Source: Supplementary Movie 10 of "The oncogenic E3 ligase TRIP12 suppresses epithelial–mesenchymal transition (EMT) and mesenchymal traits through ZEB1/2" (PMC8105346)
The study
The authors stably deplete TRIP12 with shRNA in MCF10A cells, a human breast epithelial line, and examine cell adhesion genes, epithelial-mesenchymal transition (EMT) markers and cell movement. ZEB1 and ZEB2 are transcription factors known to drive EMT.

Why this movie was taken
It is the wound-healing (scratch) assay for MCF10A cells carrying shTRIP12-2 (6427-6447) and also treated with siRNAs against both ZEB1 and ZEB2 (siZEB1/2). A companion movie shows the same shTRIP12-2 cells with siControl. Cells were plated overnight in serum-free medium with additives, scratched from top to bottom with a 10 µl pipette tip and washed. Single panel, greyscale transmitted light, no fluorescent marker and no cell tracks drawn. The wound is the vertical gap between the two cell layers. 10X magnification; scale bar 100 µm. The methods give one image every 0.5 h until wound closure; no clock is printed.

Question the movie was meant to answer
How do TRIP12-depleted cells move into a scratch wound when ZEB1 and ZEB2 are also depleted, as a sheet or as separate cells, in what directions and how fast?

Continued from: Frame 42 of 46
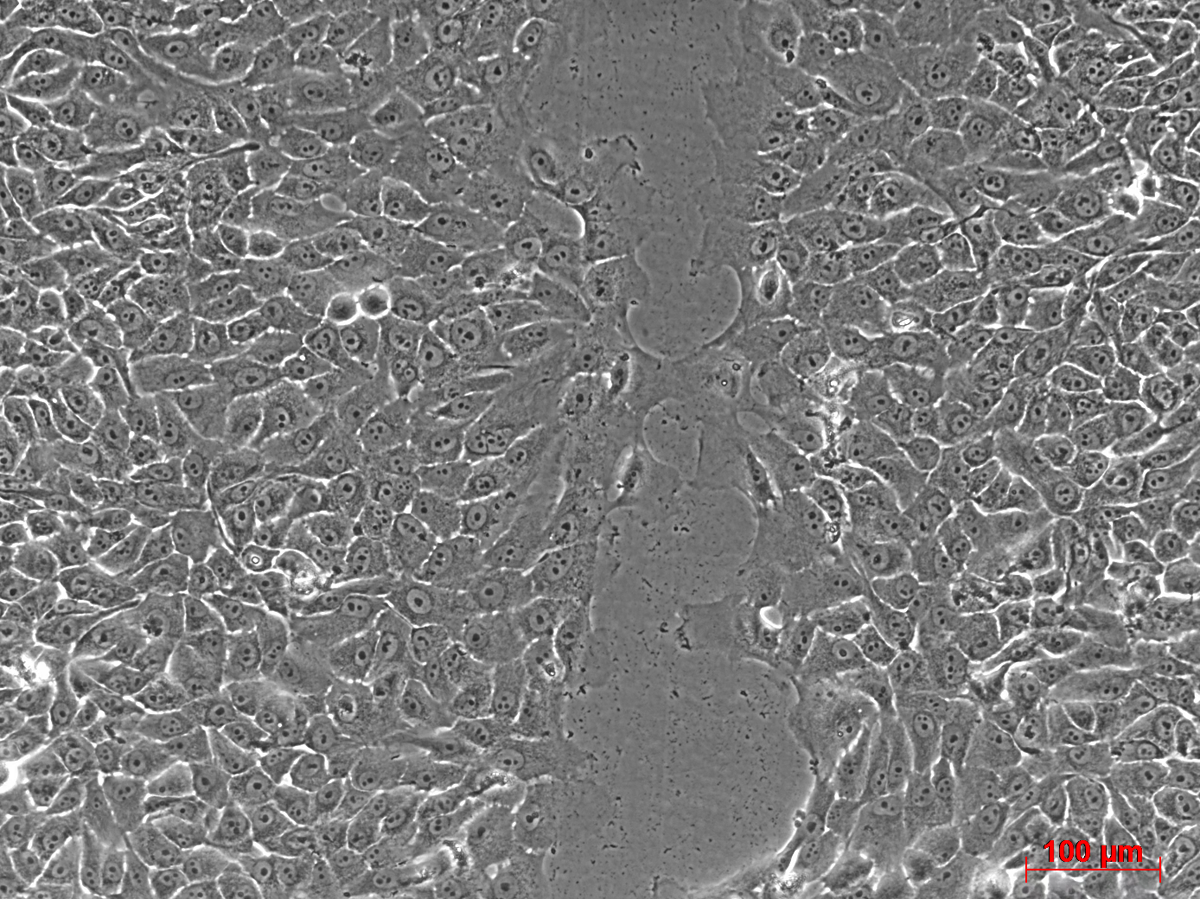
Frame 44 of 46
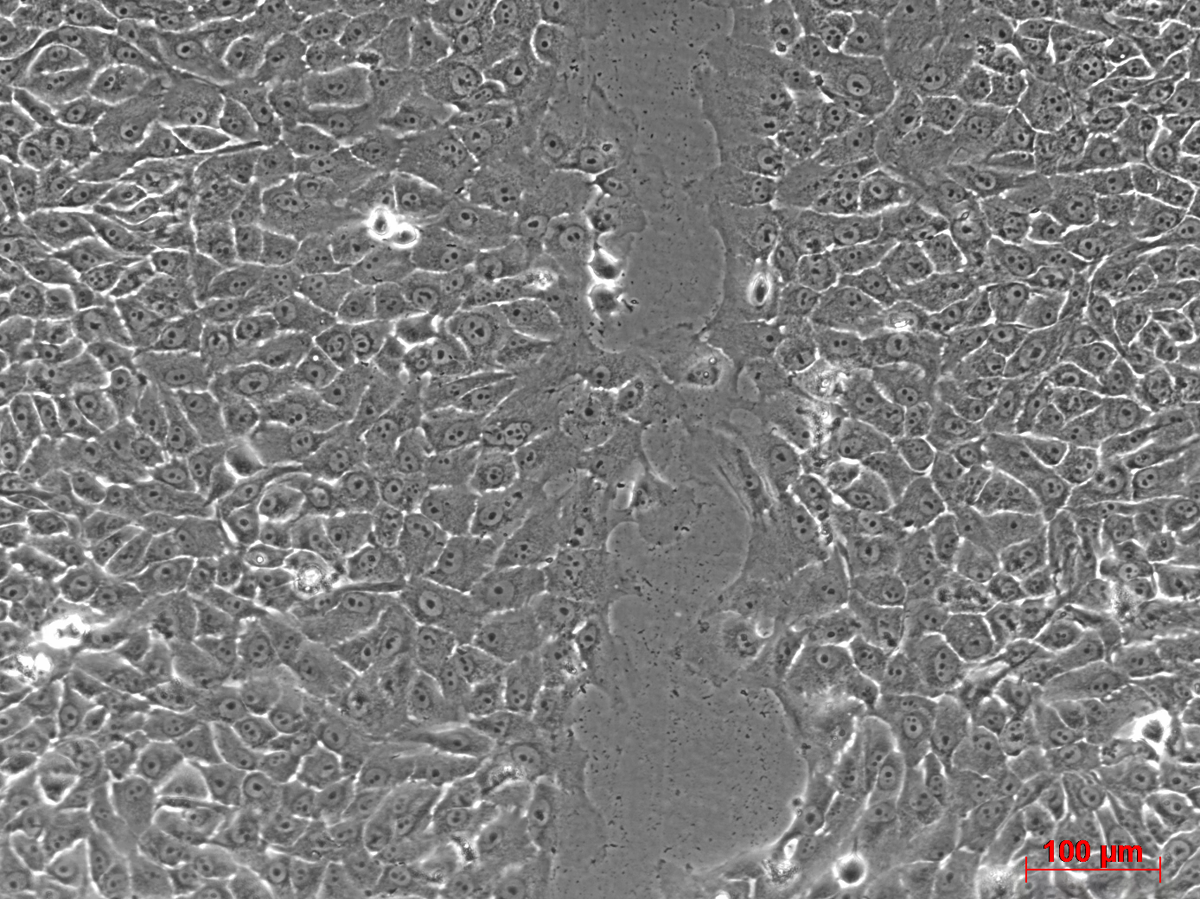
Mitosis has now reached the leading edge, and it briefly costs the front its protrusion. A border cell beside the pocket beyond the first bridge rounded into a spindle shape lying along the margin, its lamella apparently drawing back roughly 10 µm. It then split into two daughters lined up along the front. Neither escaped, though both are still rounded. This orientation argues against a fixed division axis across the margin; the cell's own long axis, here parallel to the edge, may have set it.

Three cells further back in that sheet rounded and divided within 1 h, and their daughters remain or are respreading in the layer, so local contacts evidently survive division.

The first bridge is filling with cell bodies: nuclei from the two sides are now about 60 µm apart, down from about 80 µm. The small bare patch has lost its clear rim, so the second bridge's seal is uncertain. The smooth arc stalled, leaving up to about 170 µm open.

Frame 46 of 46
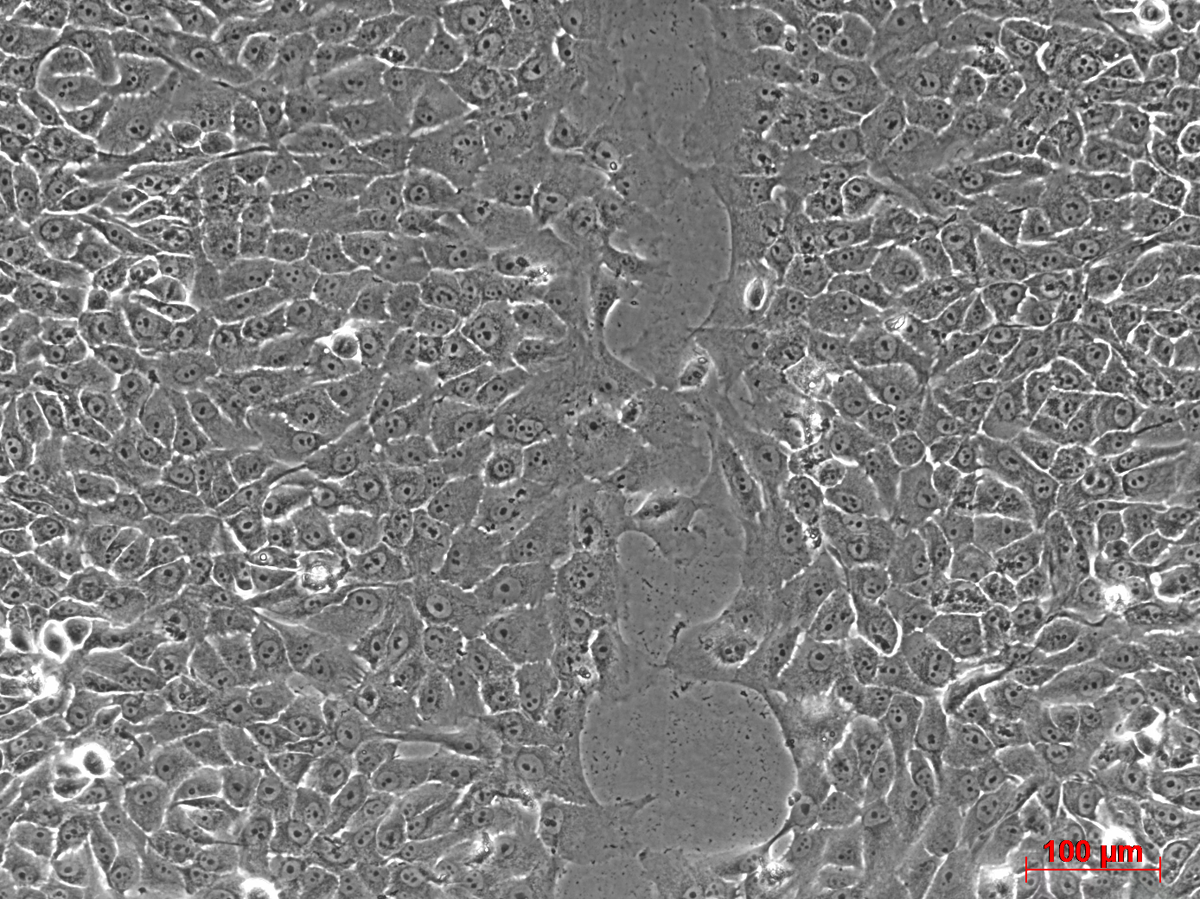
The sheets finish the movie joining by bridges and still moving collectively. The oblique group's leader has spread its lamella across to the opposite sheet, making a third bridge that separates a middle pocket from the large opening beside the smooth arc. Lamellae also appear to have met at the far end of the pocket beyond the first bridge, enclosing it. The large opening is still about 160 µm across, so closure is incomplete. At the second bridge, a narrow cell body now lies partly across the contact and the small patch beside it looks largely covered by lamellae, favouring a real seal.

The two border daughters respread within half an hour. One now protrudes into the gap while the other lies along the margin, so mitosis paused protrusion there only briefly. Further back, one bright pair flattened and other cells rounded.

Over 22.5 h the front with the fingers advanced about 14 µm/h on average and the opposite one about 11 µm/h, uneven but cohesive, with no cell escaping. ZEB1/2 dependence still requires the siControl companion.

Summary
MCF10A cells closed most of a wound about 630 µm wide by collective migration: border cells protruded and followers moved with them, through junctional pulling, their own hidden (cryptic) lamellipodia, or both. By 2.5 h (frame 6) nuclei behind both margins were moving. The fronts lagged and caught up locally, and by 8.5 h (frame 18) lamellae were shared among many border cells. Between 12 and 13.5 h (frames 25-28) one front was drawn into two fingers, the faster leader reaching about 50 µm/h. That leader then slowed while its followers kept their pace and caught up (frame 31), and the finger tips joined at about 16.5 h, enclosing a bare island. Cells rounded and divided throughout and mostly respread within about an hour, without leaving the layer. The sheets first touched at about 18.5 h (frame 38). That contact lasted and filled with cell bodies, and others divided the gap into pockets. At 22.5 h closure was incomplete, with an opening of about 160 µm remaining.

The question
The cells moved as sheets. No cell was seen to migrate free, although border cells partly parted from followers and a lateral strand was lost (frames 18, 28). Fronts averaged about 14 µm/h on the fingered side and 11 µm/h opposite, with local values from near zero to about 50 µm/h. In the authors' tracked copy of this field (Supplementary Movie 12), 15 cells had net speeds of about 8-17 µm/h. Fourteen ended within about 20° of straight across the wound and one, in the oblique group, at about 38°; the cleanly recovered paths were 50-80% straight. Frames 1, 18, 28, 38 and 46 show this. In the siControl companion (Supplementary Movie 9), separate, often spindle-shaped cells were in the gap by 5 h, and their tracks (Movie 11) wander and turn back, yet a similar area was covered by 22.5 h. ZEB1/2 depletion thus appears to change how these cells move, from single to sheet, more than how fast they close the gap. One field per condition, looser packing in the siControl field at the start and no proof of knockdown in the movies limit that conclusion.

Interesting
First, smooth arcs advanced slowly beside spreading leaders, and smooth-rimmed pockets formed between bridges (frames 38, 46). Contractile actomyosin cables may border them, with lamellae taking over where cables relax. Moderately sure of tension, unsure of cables. Test: live F-actin and myosin imaging, laser cuts of the rim, and ROCK or Rac inhibition.

Second, a border cell divided along the margin (frame 44), whereas several pairs further back divided across it. Cell shape or stretch may set the axis, and division paused protrusion only briefly. The events are clear, but a rule is not established with so few. Test: score many divisions with labelled histone and junctions against prior cell shape and measured traction.

Third, a stationary particle moved about 35 µm toward the sheet after a lamella reached it (frame 34). Retrograde actin flow could carry it through adhesions, though simple tugging is possible. Moderately sure. Test: coated beads, actin speckle imaging and integrin or myosin inhibition.

